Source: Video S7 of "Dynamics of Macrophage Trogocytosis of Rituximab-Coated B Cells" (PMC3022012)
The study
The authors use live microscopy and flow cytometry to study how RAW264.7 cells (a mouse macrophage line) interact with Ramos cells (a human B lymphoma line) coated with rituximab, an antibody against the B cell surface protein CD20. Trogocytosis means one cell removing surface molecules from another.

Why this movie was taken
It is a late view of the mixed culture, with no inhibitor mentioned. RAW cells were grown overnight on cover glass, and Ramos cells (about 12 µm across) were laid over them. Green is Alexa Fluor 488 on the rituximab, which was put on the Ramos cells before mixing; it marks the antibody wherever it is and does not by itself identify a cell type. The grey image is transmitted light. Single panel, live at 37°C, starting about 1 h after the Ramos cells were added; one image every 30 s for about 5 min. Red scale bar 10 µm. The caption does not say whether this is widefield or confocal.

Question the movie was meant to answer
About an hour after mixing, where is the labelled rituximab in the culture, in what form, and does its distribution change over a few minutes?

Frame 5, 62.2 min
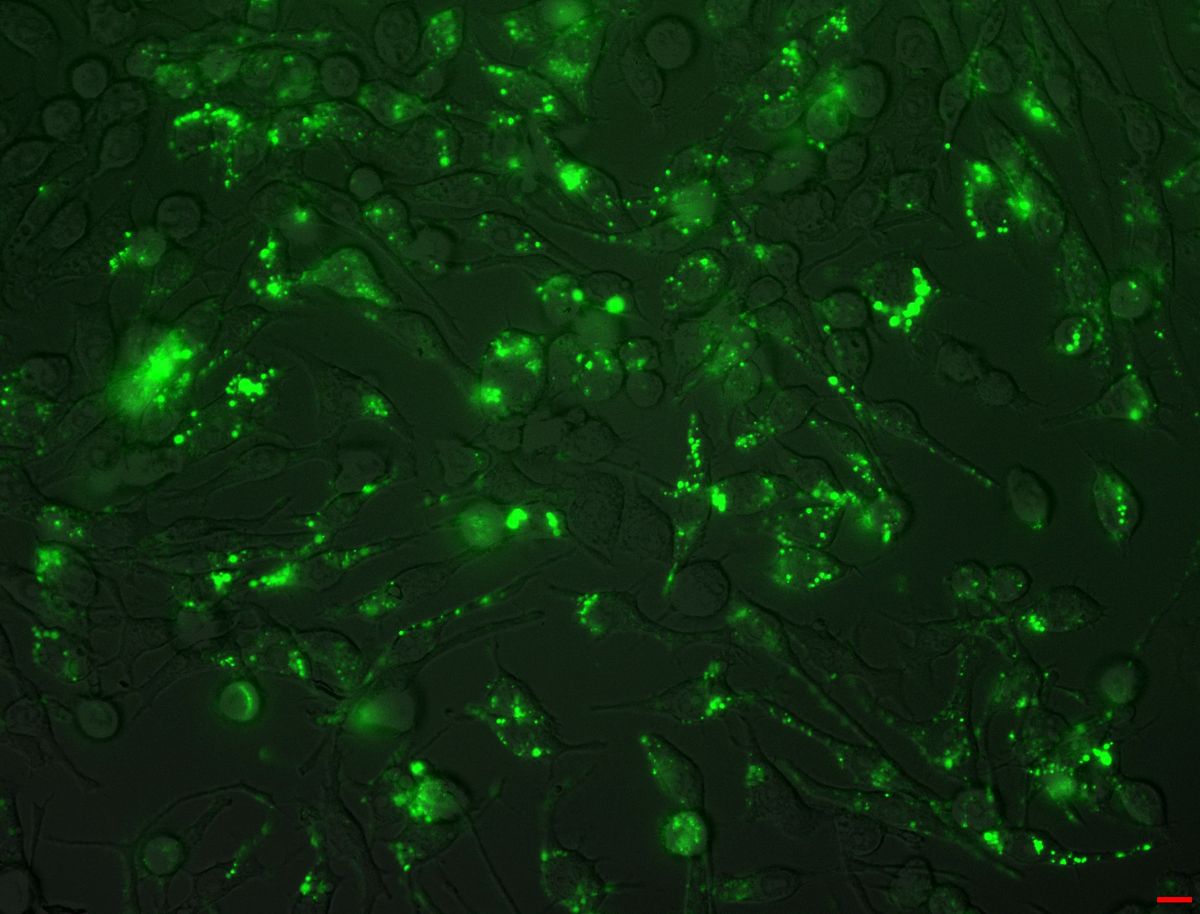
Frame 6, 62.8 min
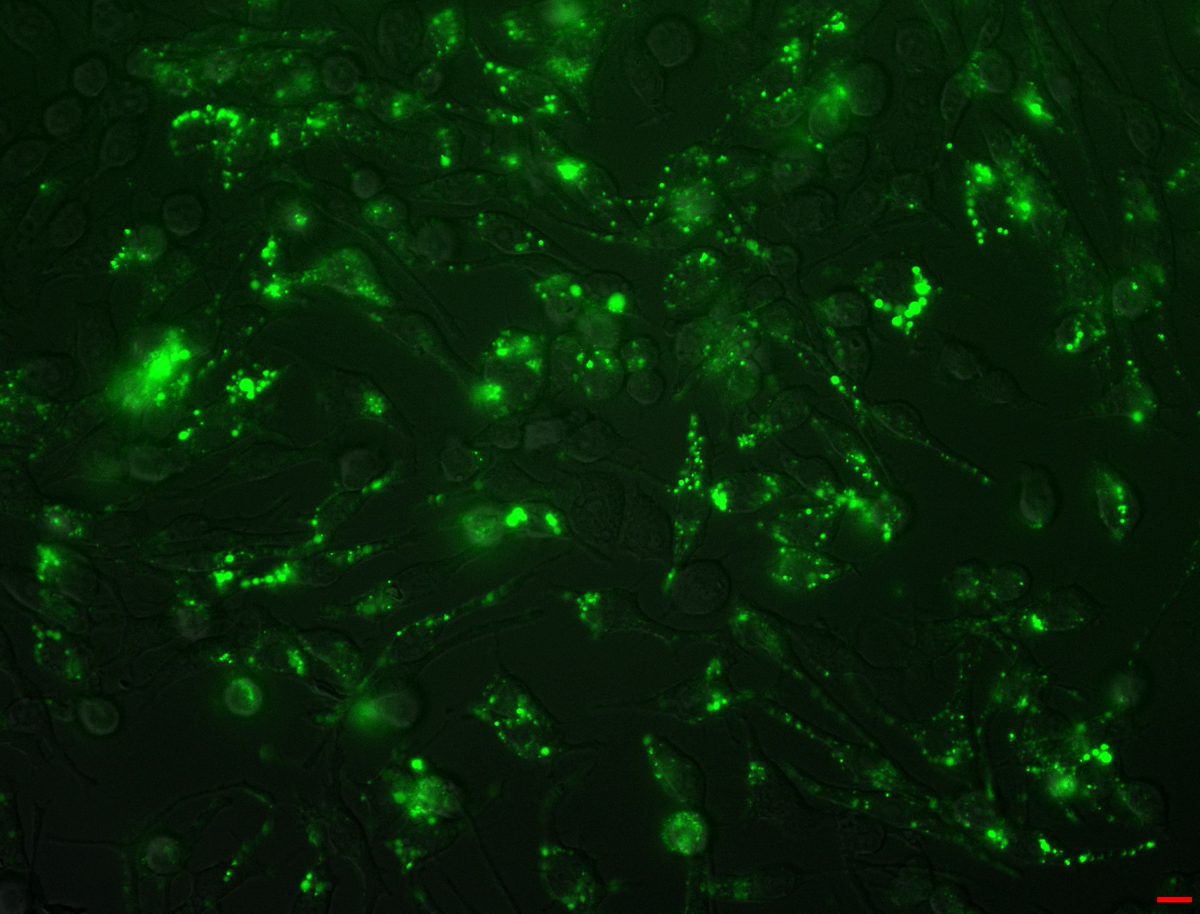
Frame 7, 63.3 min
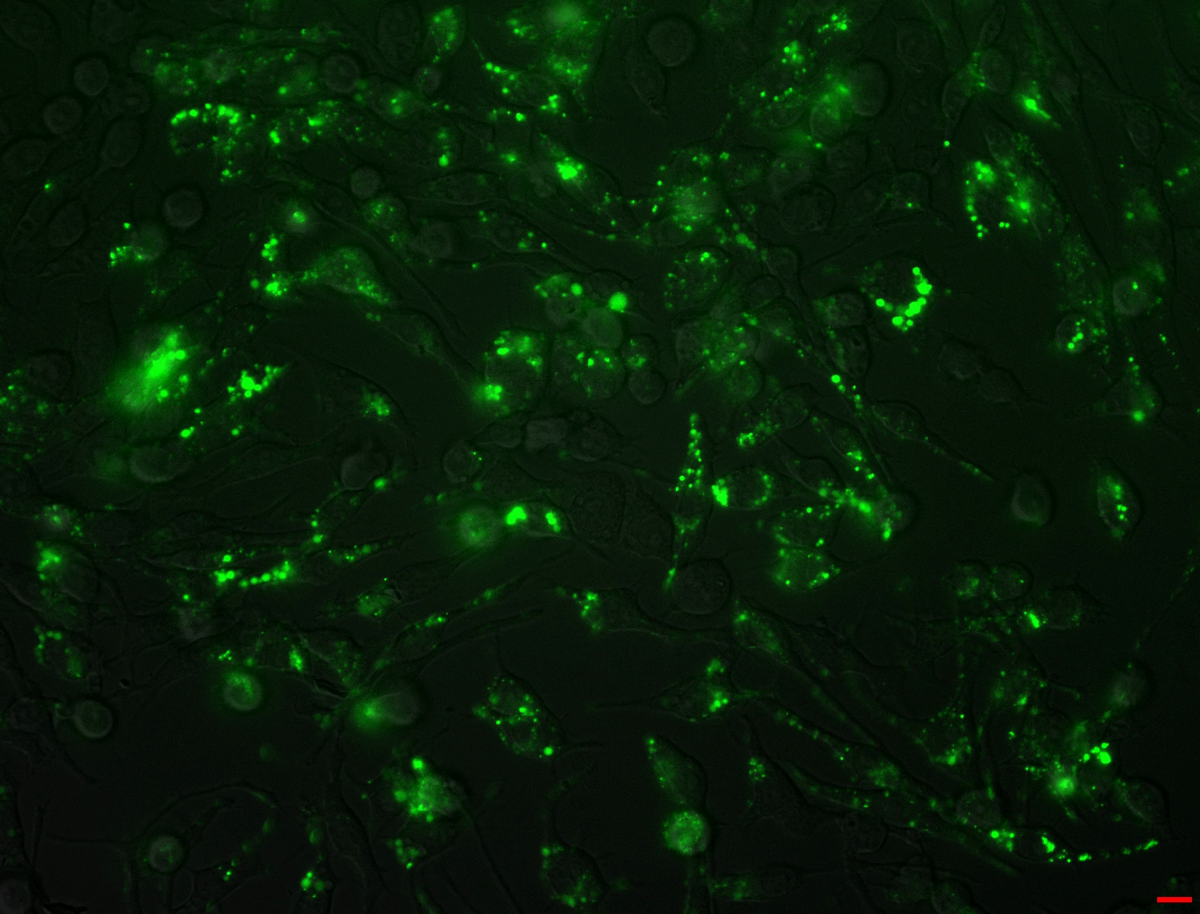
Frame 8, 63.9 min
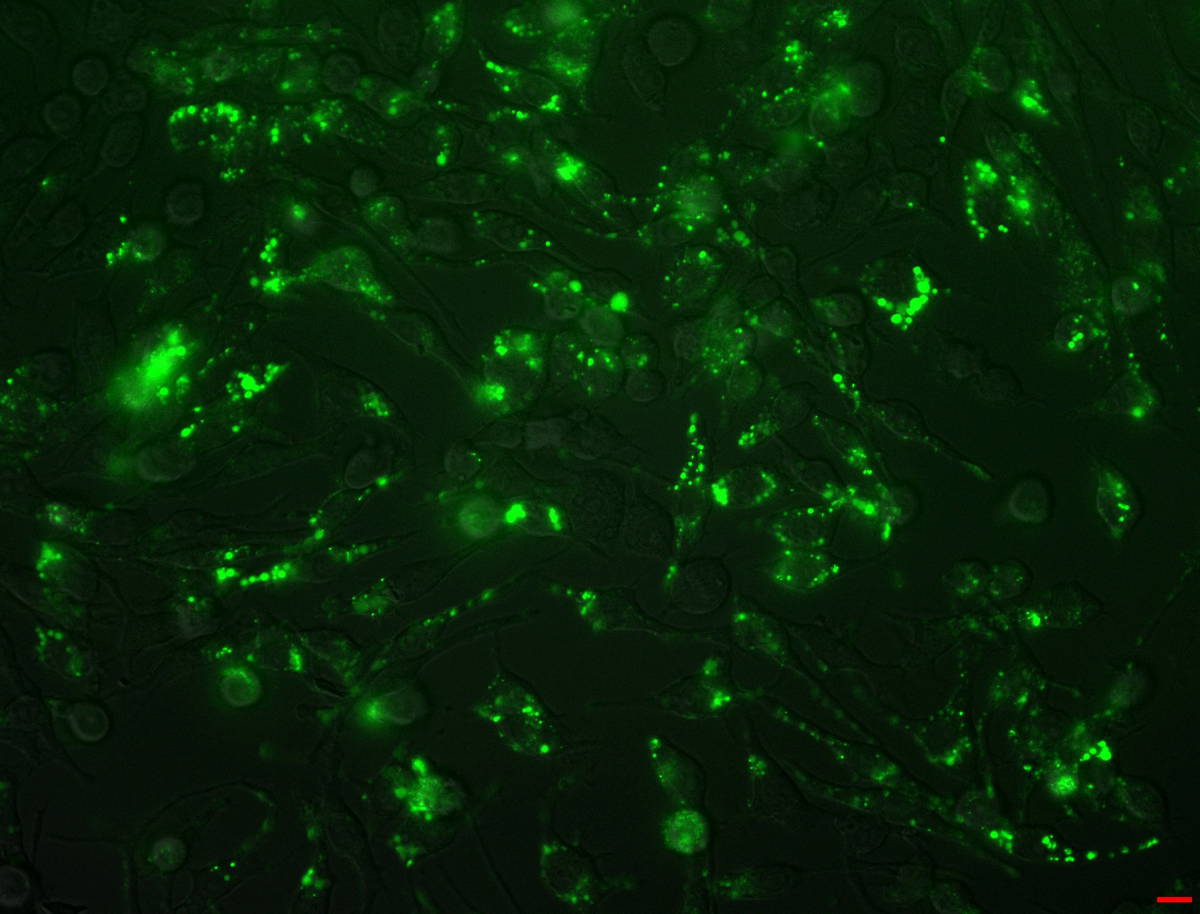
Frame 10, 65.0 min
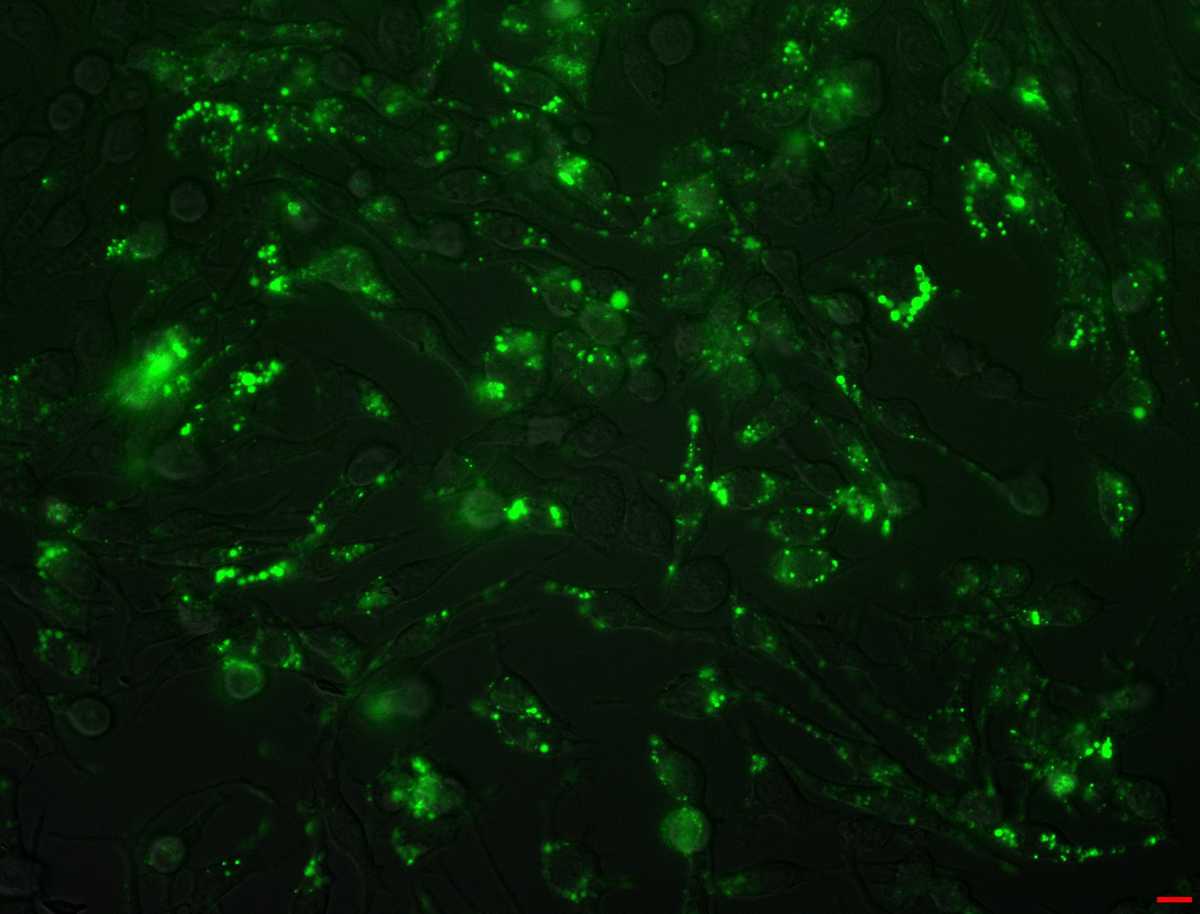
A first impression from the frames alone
Large rituximab package leaves one cell body through a narrow junction, followed by a smaller one. Seen, from the frame-by-frame notes: after little movement, the globule advances about 6, 3-4 and 1.5 µm in successive 30 s steps and nearly stops beside a round cell. The smaller package follows the same route with different timing, and the original cell body is left nearly empty of bright label. Inference: directed transport or cytoplasmic streaming is likelier than jitter. Movement into a neighbouring cell would mean secondary transfer of antibody after the first uptake, but the frames do not show a membrane being crossed. The steps sum to about 11 µm, slightly less than the 13 µm in the summary.

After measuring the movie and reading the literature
Antibody cargo moves forward as its cell advances
In one cell of one movie, a bright antibody package slips through a narrow neck in about two minutes and the cell's nucleus and rear follow more slowly, so this is more likely one advancing macrophage than antibody handed to a neighbour, although no membrane marker was available to test that.

What cannot be tested comes first: this movie has no membrane marker, depth resolution or inhibitor, so neither crossing of a cell boundary nor the driving force can be settled. Everything below is one event in one cell, with two packages.

The movement itself is real. A large rituximab-positive globule stays near the front of a spindle-shaped cell for two minutes, then moves 1.4, 6.1, 3.3 and 1.6 µm in successive 30 s steps and stops beside a round cell. A smaller package follows about two minutes later. Bright label on the body falls by two thirds as it rises beyond the neck. Drift of about 1 px a frame cannot explain a 20 px jump. Identity across that jump is inferred.

The first reader's directed transport or streaming is supported over jitter. Secondary transfer is not shown. The transmitted light favours one advancing macrophage: its nucleus moves 4.9 µm along the same path, while four neighbouring nuclei move 0.7-1.2 µm (1 of 5 advancing). Its rear outline follows, and a granular lobe with no visible nucleus becomes clear beyond the neck. I put movement within one cell at 0.7 and transfer to a second cell at 0.15.

Several measurements limit this. By frame 7 the globule has covered 81% of its path but the nucleus only 29% of its own, so the cell's advance did not simply push the cargo. A punctum in the neck stays put while the globule passes, which argues against uniform bulk flow. The width profile shifts forward rather than proving contraction. A texture measure of the lobe showed no steady growth, so its swelling is a visual judgement in a region spoiled by compression. Labelled puncta lay beyond the neck from the start. Bulk flow and motor transport therefore remain open.

In the source paper, acquired rituximab streams in a directed manner in RAW cells (Video S6) and collects in large vacuoles (Video S7). Figure 4 shows puncta along an elongated cell, Figure 5 co-transferred membrane, and Figure 6 label becoming internal by 45-90 min. None shows this event. I found no repeat in 3 other movies viewed, of which only S6 is at a matching stage.

True handover between phagocytes has been shown elsewhere with marked donors and acceptors, the test lacking here. What is left as new is a single timed example: a large package passing a neck ahead of its advancing nucleus. Two membrane colours with confocal imaging every 1-2 s, and nocodazole or an actin inhibitor, would decide between the explanations.

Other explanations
Transfer into a second cell across the neck: 0.15. For: the neck looks like a boundary, labelled material was already beyond it, and cargo moved before most of the body did. Against: no second nucleus seen in the lobe; source nucleus and rear advance along the same path. Not excluded. | Entry into the round cell: 0.03. It is about 12 µm, like a Ramos cell; the globule stops at its edge while it shifts away. Its identity is inferred. | Rigid carriage by the cell body: 0.02 alone; the globule moves 13.1 µm against 4.9 µm and earlier. | Label outside the cell, on its surface or between cells: 0.05; internalization was not tested here. | Drift, focus or identity swap at the single large jump: 0.05; drift is too small, but a swap with a neck punctum is not formally excluded.

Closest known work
Nearest: PMC3022012 (source, opened in passages): same cells and label, directed streaming within RAW cells and large vacuoles. Left as new: one time-resolved example in which a large package passes a neck ahead of its advancing nucleus. PMC7480866 (opened): simulation of rear-squeezing migration with cytoplasmic flow; similar mechanical idea, but our data do not establish squeezing. PMC7600949 (opened): nanoparticles passed between RAW264.7 cells through nanotubes, with dye-marked donor and acceptor; different cargo, true transfer. PMC6746390 (opened): tethered neutrophil-to-macrophage spore handover with phagosome transfer, two membrane colours; saw no macrophage-to-macrophage transfer itself but cites it. PMC8184920 and PMC4819607 (abstracts only): lysosomes at the uropod of motile cells; lysosomal storage impairs macrophage migration.

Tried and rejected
My first reading, that the rear emptied and squeezed the cargo forward, was withdrawn: timing shows the cargo leading the body, and the width change is mostly a shift of the outline. Field-wide linking: strict settings lost the known jump, relaxed ones mislinked clusters. Lobe texture: no steady growth, confounded by compression and frame contrast. Rearmost widths in late frames: edge detection failed. Kymograph: two diagonal tracks, no decisive membrane line. Volume balance not attempted.

